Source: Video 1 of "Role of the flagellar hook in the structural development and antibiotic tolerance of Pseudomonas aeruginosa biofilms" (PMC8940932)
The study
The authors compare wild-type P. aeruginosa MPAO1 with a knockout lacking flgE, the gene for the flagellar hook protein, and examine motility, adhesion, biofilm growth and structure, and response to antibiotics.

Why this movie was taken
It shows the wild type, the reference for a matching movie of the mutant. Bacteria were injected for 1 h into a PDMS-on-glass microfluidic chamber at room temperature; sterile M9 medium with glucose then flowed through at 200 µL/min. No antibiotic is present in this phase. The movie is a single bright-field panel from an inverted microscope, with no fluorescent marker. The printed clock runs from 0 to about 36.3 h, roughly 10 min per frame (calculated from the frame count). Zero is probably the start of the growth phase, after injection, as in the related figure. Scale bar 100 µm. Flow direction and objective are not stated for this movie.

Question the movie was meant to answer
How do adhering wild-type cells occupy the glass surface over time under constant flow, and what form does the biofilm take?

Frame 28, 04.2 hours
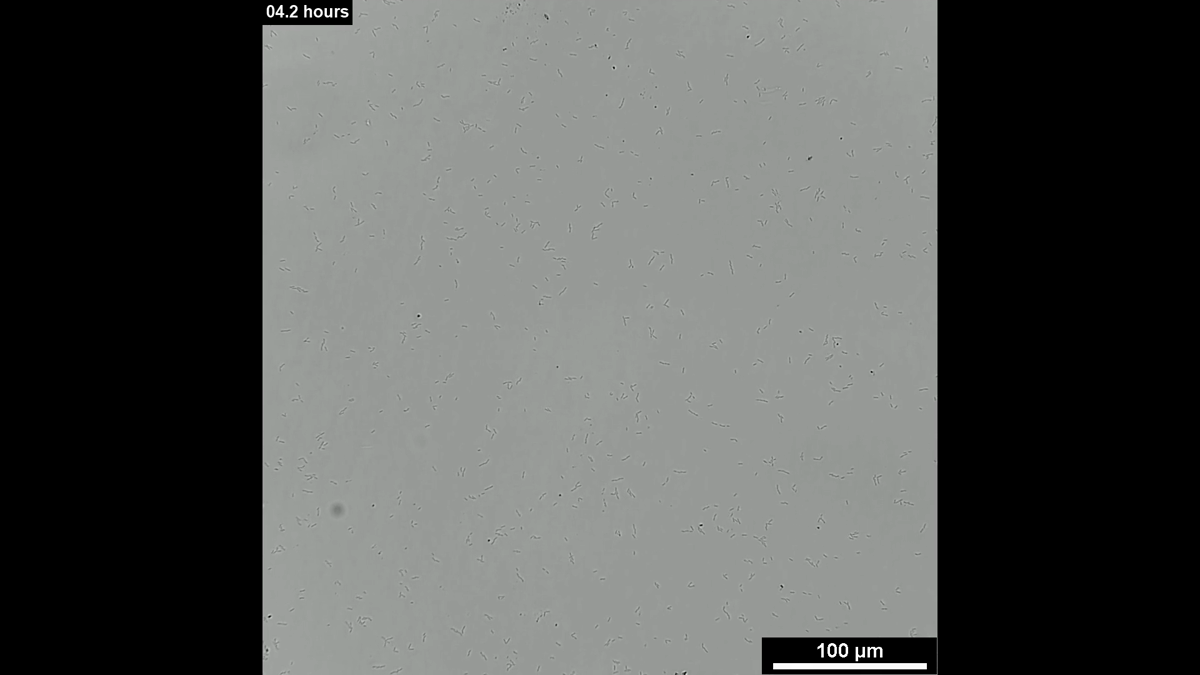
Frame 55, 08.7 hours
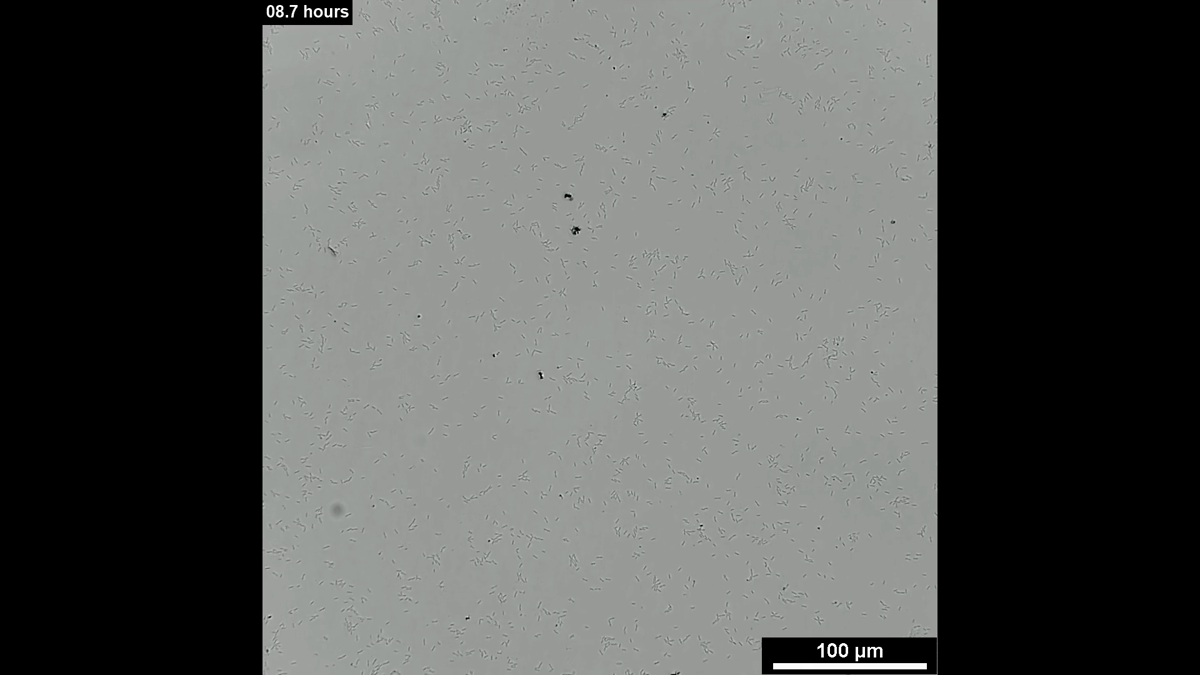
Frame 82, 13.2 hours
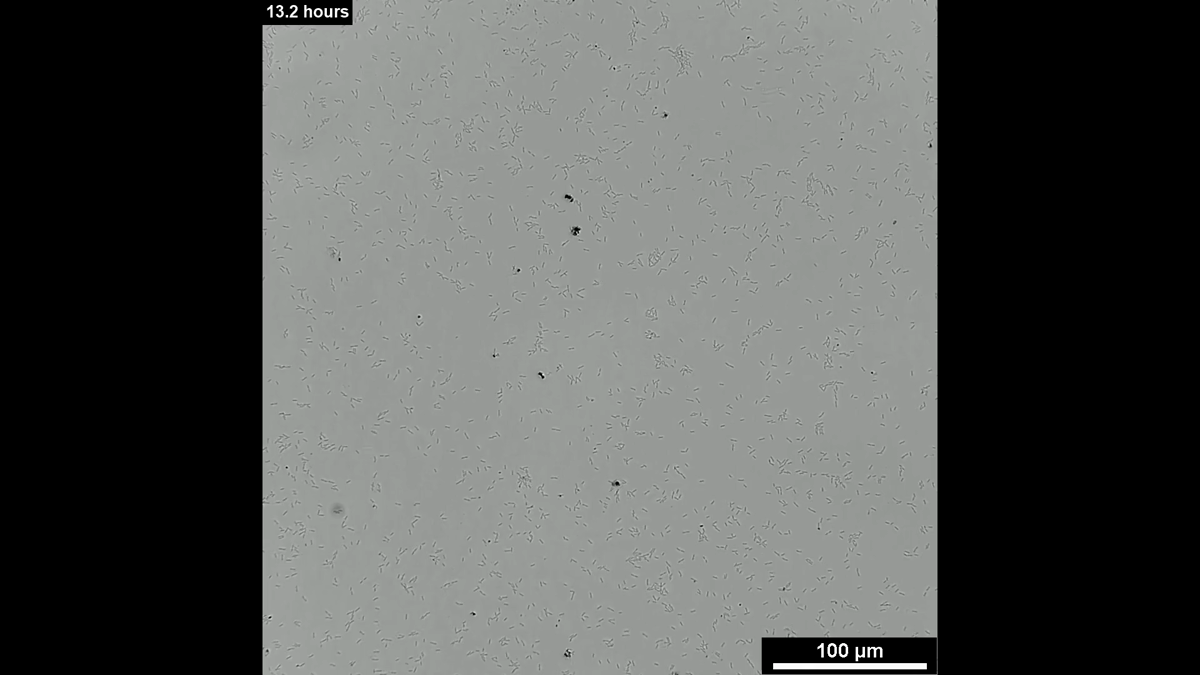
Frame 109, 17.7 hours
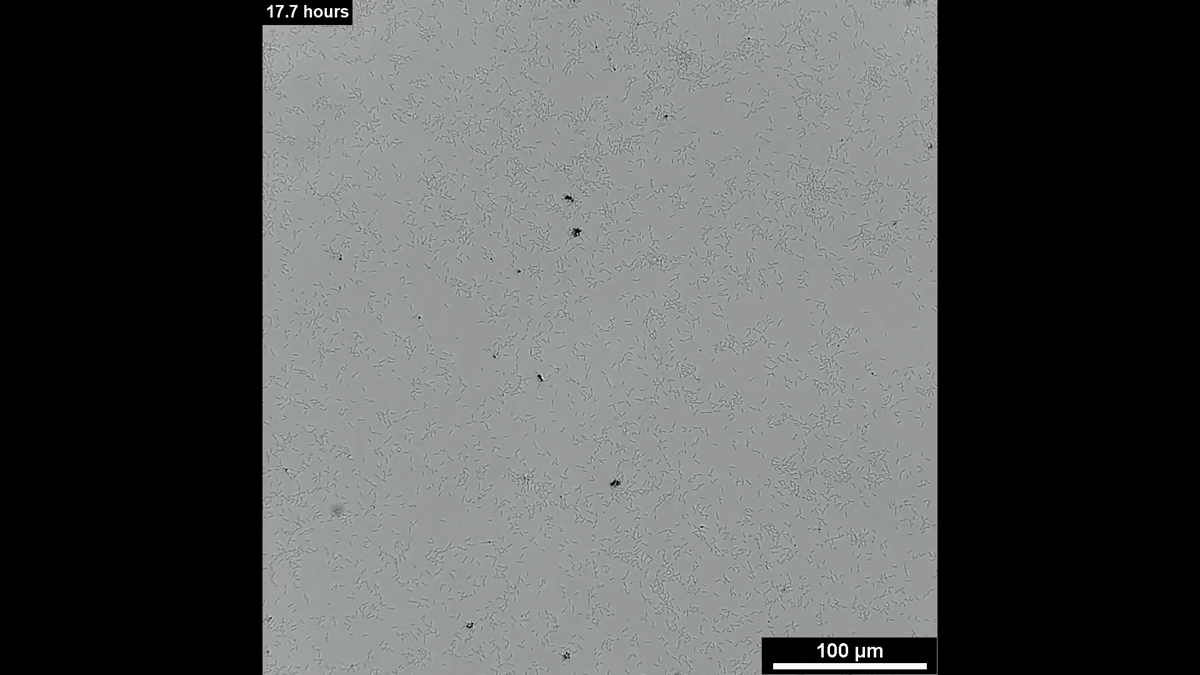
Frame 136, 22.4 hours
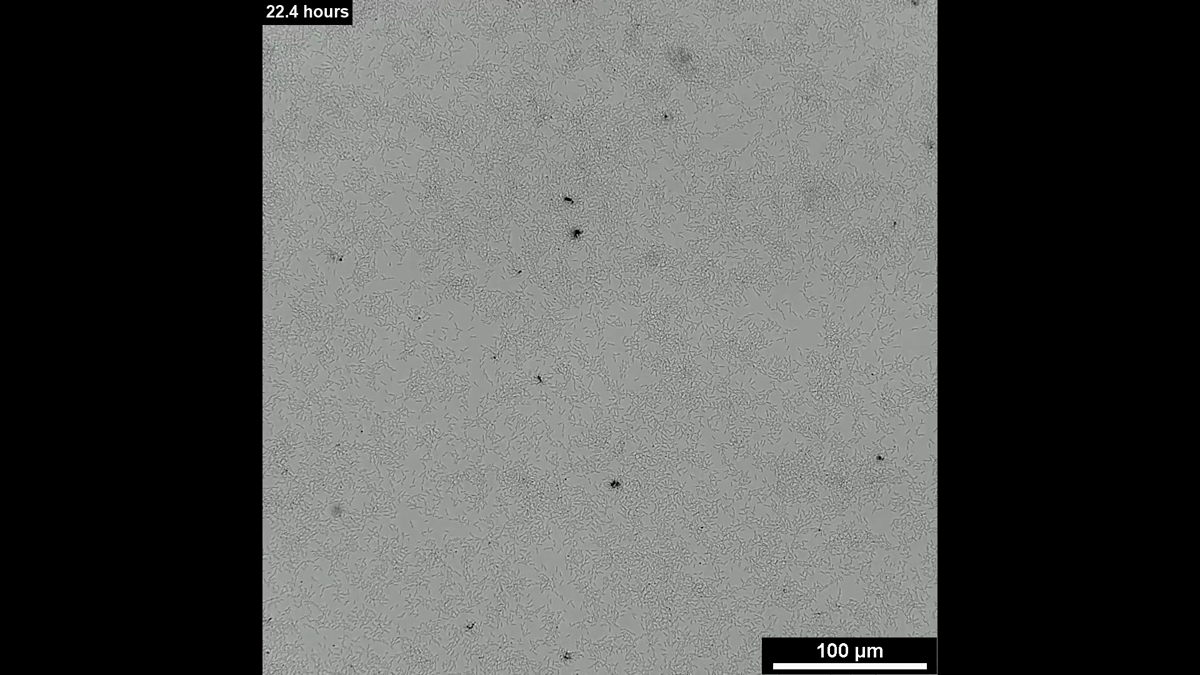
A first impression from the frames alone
A family loosens during the pause, then a dense cluster forms again close to the same site. Seen: families occupy this neighbourhood from about 4 to 8 h, become hard to distinguish among separate rods around 10-12 h, and a tight cluster reappears there from about 13 h, widening into the strongest dark patch of the close-up, which lasts to 36.3 h. The notes match late dark patches to density at 17.7 h; this would push the memory back across the pause to the founders. Inference: cells may leave adhesive residue that favours later retention, or a few anchored relatives may have stayed. Established: in P. aeruginosa, deposited Psl can bias where later cells settle and move. One site could be chance.

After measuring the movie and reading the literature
Bacterial family never left its later cluster site
At the two places that fit the description, the dense late patch grows from a small group of bacteria that stayed on the spot throughout, so no memory of an abandoned site is needed to explain it.

Wild-type Pseudomonas aeruginosa settles on glass, gains little for a few hours, then covers it as a flat film. The first reader saw a family vanish in that pause and a cluster reappear at the same place, suggesting that founders mark the ground.

The pause is real: coverage stays at 4.1-4.6% from frame 55 to 79 and reaches 10% by 109. The coincidence of place is real too: two sites fit the wording, and each goes from small families to a dense cluster and a late dark patch.

The disappearance is not there, at 0 of 2 sites. The better match holds a knot of touching rods in every frame from 55 to 75, stretching and compacting while loose rods pass. Its local cell area is 71, 80, 81, 95 and 101 pixels at frames 44, 58, 66, 70 and 80. Following one connected group back from frame 80 to 44 finds no break at either site (pictures).

How general is this? Of 61 families at frame 46, 52 kept at least half of their local area to frame 80, nine lost more, and none lost half and re-formed by then. Early density predicts density at frames 106-112 (r = 0.40, shift null SD 0.03), but hardly at all once density in the pause is known (partial r = 0.015). Against a wider claim, only 7-15 of the 25 densest clusters at frame 80, depending on the size limit, trace back as one unbroken group. Many later clusters therefore also involve joining, splitting or new arrivals.

I tested whether emptied ground is special. Fifty-one emptied patches refilled by +0.05 to +0.10 more than matched unused ones (p = 0.05-0.25). Other windows gave both signs, including one brief +0.16 at p = 0.004. The same test detects recently arrived cells clearly (+0.29, p = 0.002). A moderate residue effect is not excluded, but the described site does not need it.

The ΔflgE movie also shows early density predicting later density. The paper reports that the wild type spreads and stays flat; Fig. 5 is too coarse to add to this. Lineage tracking in PAO1 has already shown staying families that found small microcolonies beside exploring ones, and that PAO1 families generally stay.

Seen: continuous occupation. Untested: descent from founders and cause of retention. One field, ten-minute frames, no labels; late light loss follows density only weakly (r = 0.28).

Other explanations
1. Adhesive residue on emptied ground attracts later cells. The site was never empty, so about 4% here. Field test, 14 px boxes occupied at 30-52 and empty at 62-72 (n = 51) against never-occupied boxes (n = 160), matched for neighbour density: later occupancy +0.054 (p = 0.25), +0.104 (p = 0.05), +0.065 (p = 0.24). Going towards the rival: 6 of 9 differences are positive, and one short-lived value is +0.156 (p = 0.004), which then reversed to -0.047. A re-run with slightly different bins gave +0.107, p = 0.07; positive control +0.292, p = 0.002. A moderate effect is not excluded. The decisive tests, Psl staining and a psl mutant, cannot be run on these movies.
2. Recruitment of outside rods and merging. Likely contributes, and the 10-18 broken chains of 25 require something like it. About 6% as the main cause at the described site; shares need lineage labels.
3. Coincidence of place. Rejected for the field: density persistence exceeds all 400 shifted maps.
4. Fixed defect or debris. Unlikely: debris masked (7.3% of field), loss divided by early frames, rods resolved.
5. Drift. Below 1 px between compared frames.

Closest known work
PMC6615863 (passages opened): the nearest. PAO1 families with high c-di-GMP stay attached after division, move little and produce small microcolonies; low c-di-GMP families travel or detach. Same: staying groups beside mobile rods. Differs: lineage tracking and reporter there; label-free MPAO1 here, followed into a flat film.
PMC7042694 (passages opened): PAO1 families generally stay on the surface, with early Psl helping spatial neighbours.
Zhao 2013 on Psl trails: not readable here, known only as a citation in a check. PMC9075953: search result only.
Left as new: only a label-free count in MPAO1 (52 of 61 families keeping their place through the pause); no new principle.

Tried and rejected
A general claim that late clusters come from unbroken families: narrowed, because only 7-15 of 25 pass the connected-group test. Early families that loosen and re-form by frame 80: 0 of 61; two nearly emptied and were back to 0.9 and 1.04 of their early area only by frames 106-112, when field coverage had more than doubled. The dipping site (624,144) fell to 9 px and filled with new rods about 20 px from the old chain; a second region around (539,108) was viewed and rearranges without a clear empty phase. Residue at emptied boxes: no consistent effect. Early density beyond intermediate density: partial r 0.015 and 0.02. A first segmentation run returned nothing.

